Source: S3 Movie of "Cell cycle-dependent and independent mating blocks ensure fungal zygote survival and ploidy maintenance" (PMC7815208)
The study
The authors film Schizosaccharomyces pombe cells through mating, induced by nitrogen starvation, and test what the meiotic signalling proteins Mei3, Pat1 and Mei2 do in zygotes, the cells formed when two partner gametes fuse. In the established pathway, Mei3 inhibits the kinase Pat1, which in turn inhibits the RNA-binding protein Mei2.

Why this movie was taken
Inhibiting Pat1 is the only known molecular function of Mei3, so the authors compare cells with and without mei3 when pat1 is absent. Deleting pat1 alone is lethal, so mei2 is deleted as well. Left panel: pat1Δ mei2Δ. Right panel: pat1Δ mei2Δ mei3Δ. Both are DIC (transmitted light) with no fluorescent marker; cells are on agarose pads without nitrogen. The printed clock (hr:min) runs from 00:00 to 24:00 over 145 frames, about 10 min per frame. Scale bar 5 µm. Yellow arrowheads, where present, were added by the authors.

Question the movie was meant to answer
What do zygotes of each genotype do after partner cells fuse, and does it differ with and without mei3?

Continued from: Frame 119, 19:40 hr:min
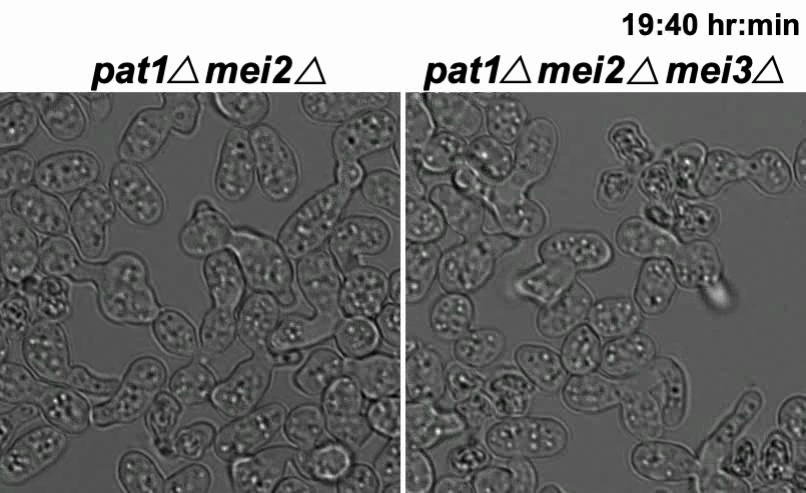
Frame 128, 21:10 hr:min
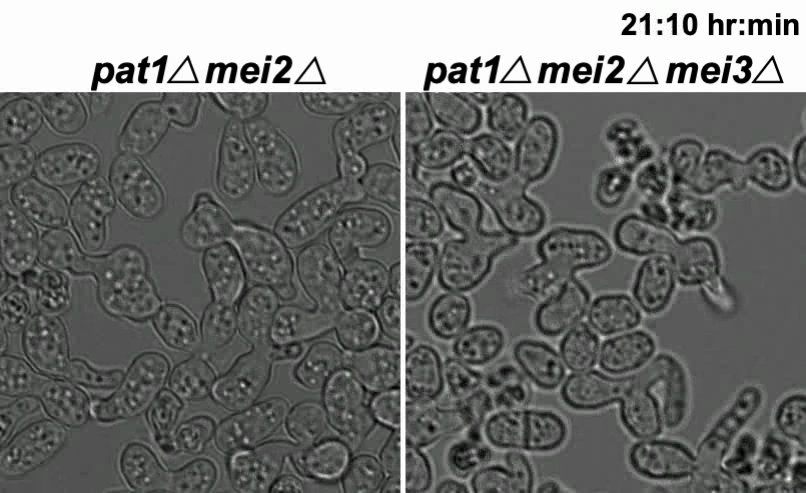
A zygote lacking Mei3 resumes polarised growth soon after forming. In the upper-right triple-mutant sister pair, the neck joined at 19:40 still has smooth sides at 20:00, bulges on one side by 20:30, and carries a rounded, granule-free bud about 1 µm long by 21:10. Cdc42 probably regrouped at the fusion site, for another mating or for vegetative growth; shape cannot say which.

Starved cells lacking Mei3 can also still enter a late division. The broad rod beside the dying cells at the lower left shows no cross-wall at 20:20, a faint one at 20:40 and a sharp septum at 21:10, all in the same dark focus, so the wall is new. The rod has no neck or side arm, so it looks unfused, and still no triple-mutant zygote visibly divides.

In pat1Δ mei2Δ, the two sisters at the lower edge now meet through a smooth, continuous-looking neck, which favours fusion, possibly after mating-type switching. The lower daughter pressed against the old bulb broadens its tip into a pale lobe beside it, without clear refusion.

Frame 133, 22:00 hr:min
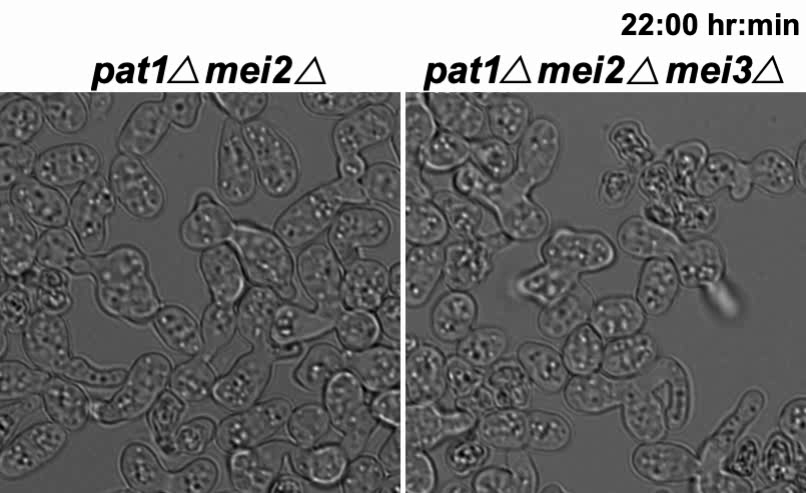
A triple-mutant zygote dies while another keeps growing and a neighbouring rod finishes dividing. In the upper-left zygote whose side arm presses toward its neighbour's neck, the lower partner is still smooth at 21:30. By 21:40 it is coarse with dark material at the junction, and it stays coarse in both focal planes, so this is not a focus effect. By 22:00 the upper partner is coarse and wrinkled too, as expected if the two share cytoplasm. Sudden loss of turgor fits a wall breach, perhaps where the arm was digesting wall to mate again, though the breach itself is not visible.

The bud on the upper-right sister zygote lengthens further, to roughly 1.3 µm beyond the neck. The rod septated since about 20:40 keeps its cross-wall through 21:50, then by 22:00 is two daughters with a notch between them. This again fits slow septum maturation followed by fast cleavage in an apparently unfused cell. No triple-mutant zygote visibly divides.

In pat1Δ mei2Δ, the two sisters at the lower edge stay joined, which favours mating but does not prove fusion. Other zygotes are essentially unchanged.

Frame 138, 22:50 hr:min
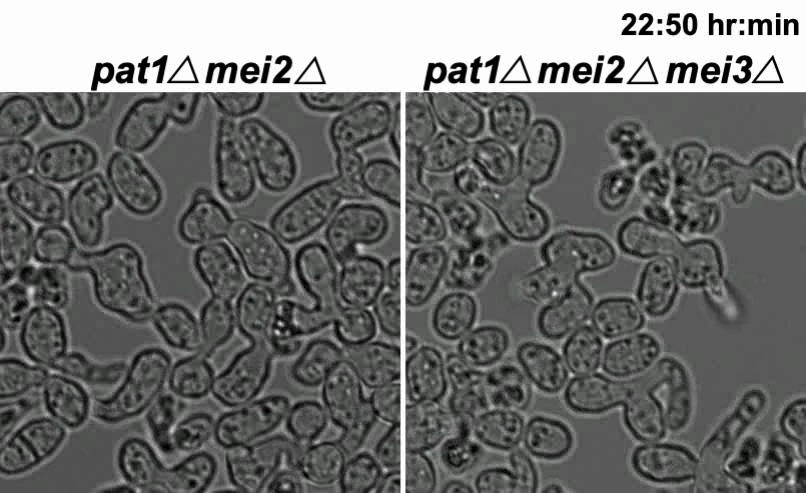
A pat1Δ mei2Δ zygote near the central cluster is breached. The granular tip of the pale, smooth process that grew from its neck keeps its outline through 22:10. By 22:20 the tip is shrunken and coarse, the process has dimmed and wrinkled, and the joined bodies lose some of their even texture in the same frame although they keep their outlines. That suggests that turgor was lost from shared cytoplasm, perhaps through a wall breach at the process tip, but the breach is not visible. Late lysis therefore affects both genotypes.

Division also continues. The two triple-mutant daughters that split by 22:00 pull apart and round up by 22:50, confirming complete cleavage. In pat1Δ mei2Δ, a lower-left rod shows a septum across its middle by 22:30, and it is sharper in the changed focus at 22:50. The rod looks unfused.

The bud on the upper-right triple-mutant sister zygote keeps lengthening. Other zygotes of both genotypes keep their necks and arms, and no triple-mutant zygote visibly divides.

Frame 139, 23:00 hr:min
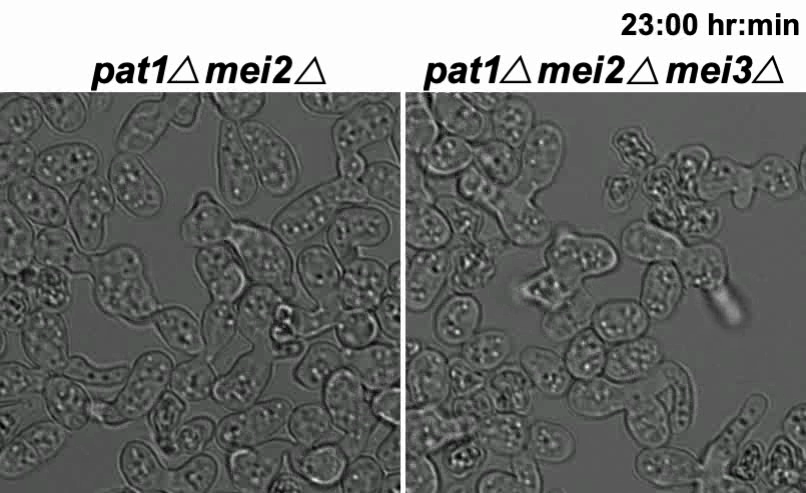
Ten minutes bring no secure growth, fusion, division or death in zygotes of either genotype. Both panels change focus together at 23:00, so the reversed granule contrast and fainter walls are not a cell response.

The new plane still helps with the triple mutants. The central zygote's side lobe, ragged at 22:50, again has a firm, pointed edge and granules inside, so it is intact and still looks like an extension of the zygote. Its lower partner fades only because it lies at another depth. On the zygote below the collapsed cluster, a process that looked thin and tapered at 22:50 now appears as a bright, blurred rod. This is probably an outgrowth tilted out of the focal plane, so its apparent thickening is not evidence of growth.

In pat1Δ mei2Δ, the septated lower-left rod has not visibly separated, consistent with a septum that must mature before cleavage. The recently collapsed cell stays coarse. Still no triple-mutant zygote visibly divides.

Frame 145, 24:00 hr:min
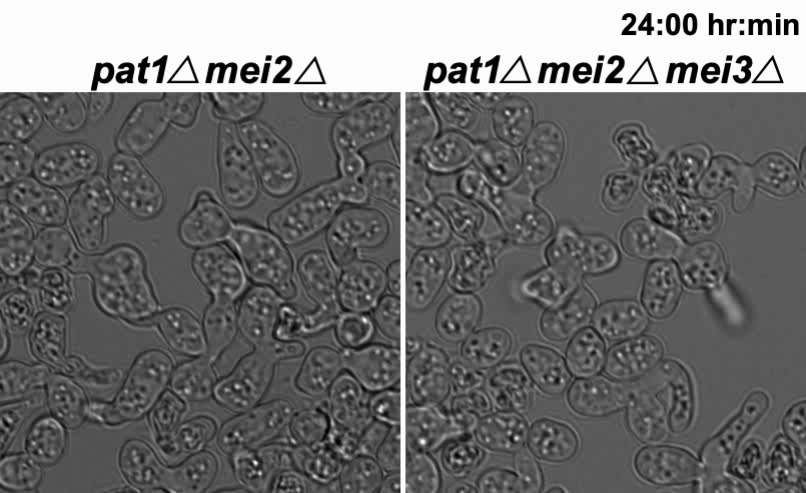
The recording ends with zygotes lacking Mei3 still joined and still growing, while pat1Δ mei2Δ cells die and divide. The upper-right triple-mutant sister zygote's neck bud is now a smooth projection about 2.6 µm long, and the out-of-focus outgrowth below the collapsed cluster and a new bump on the central zygote's upper partner also persist. Continued polarised growth without division fits zygotes that stay in a mating-competent state, though no marker shows this.

At the lower right of the pat1Δ mei2Δ group, a smooth, broad cell and its neighbours turn dark and coarse together by 23:10 and stay so, which suggests that one wall breach drained a shared cytoplasm. At the left, the daughter of the first marked zygote that had grown a long process shrinks and turns coarse by 23:20, process included. Repeated attempts to digest wall and fuse could cause such lysis, but no breach is visible. The septated lower-left rod has become two rounded daughters, so late, apparently unfused cells still complete cleavage.

Over 24 hours I saw three zygotes divide with Mei3 and none clearly without it. This fits a Pat1-independent role for Mei3 in zygote cell-cycle re-entry, but the numbers are too small to establish it, and nuclei were unseen.

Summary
Nitrogen starvation makes fission yeast shorten, arrest and mate. Normally Mei3 then inhibits Pat1, freeing Mei2 to drive meiosis. Without Pat1 and Mei2 that route is closed, so the movie shows what zygotes do instead. Both strains finished divisions and formed mating projections by 03:00, had joined pairs by 06:00, and were probably still fusing at 19:40 to 21:10, so mating needs none of these three proteins. No spores were seen. Zygotes kept growing, often from the neck: the low triple-mutant zygote's knob at 06:00 became a hooked arm by 10:30 and a long curved lobe later. In pat1Δ mei2Δ, three zygotes split near their necks, at about 10:10 and 14:40 (marked by the authors) and 11:20 (unmarked). Triple-mutant zygotes stayed joined. Zygotes of both genotypes also lysed, from 04:40 onward, often with both partners collapsing together. Apparently unfused cells of both strains divided late.

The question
The movie answers it partly. With mei3, some zygotes resume division: each of the three showed a line across the neck, most clearly a septum from 13:30 in the second marked zygote, and then came apart abruptly. Without mei3, I saw zygotes grow arms or die, but none clearly divide through 24:00. Several triple-mutant rods did septate and split (for example 15:50 to 17:00 and 20:40 to 22:00), so septation itself works and the deficit looks specific to zygotes. This supports a role for Mei3, independent of Pat1 and Mei2, in promoting cell-cycle re-entry. It fits other work in which deleting one copy of mei3 delayed premeiotic S phase by about 35 minutes (PMC13342872). The limits are three divisions, roughly a dozen zygotes per field, one field per genotype, focus shifts and unseen nuclei; a difference this size could still be chance. Counts, with DNA content and nuclear markers, would be needed.

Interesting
1. The pat1Δ mei2Δ zygotes divided at or near one end of the fusion neck, leaving the neck as a knob on one daughter. Daughters of the two marked zygotes then grew narrow tips, and one pressed its tip against its sister. The division site is secure in the second marked zygote, its cause and the purpose of the tip growth are not. Imaging Mid1, myosin and nuclei would test the plane and show each daughter's ploidy; pheromone reporters would show whether daughters mate again.

2. Fused partners died together in both genotypes. The first triple-mutant zygote to lyse was bulging toward a third cell when it collapsed at 04:40, and a three-bodied cluster collapsed at 13:20. Shared cytoplasm is likely; a breach during remating is a guess. Cytosolic markers of different colours in each mating type, with Fus1 imaging, would show fusion, and removing Fus1 after the first fusion should reduce lysis.

3. Zygotes of both genotypes grew from the neck. The clearest case is the triple-mutant sister pair joined at 19:40, whose neck budded by 20:30 and carried a projection about 2.6 µm long at 24:00. Polarity machinery may persist at the fusion site. The growth is clear, its purpose is not. Following active Cdc42 while blocking pheromone signalling after fusion would separate mating growth from vegetative growth.

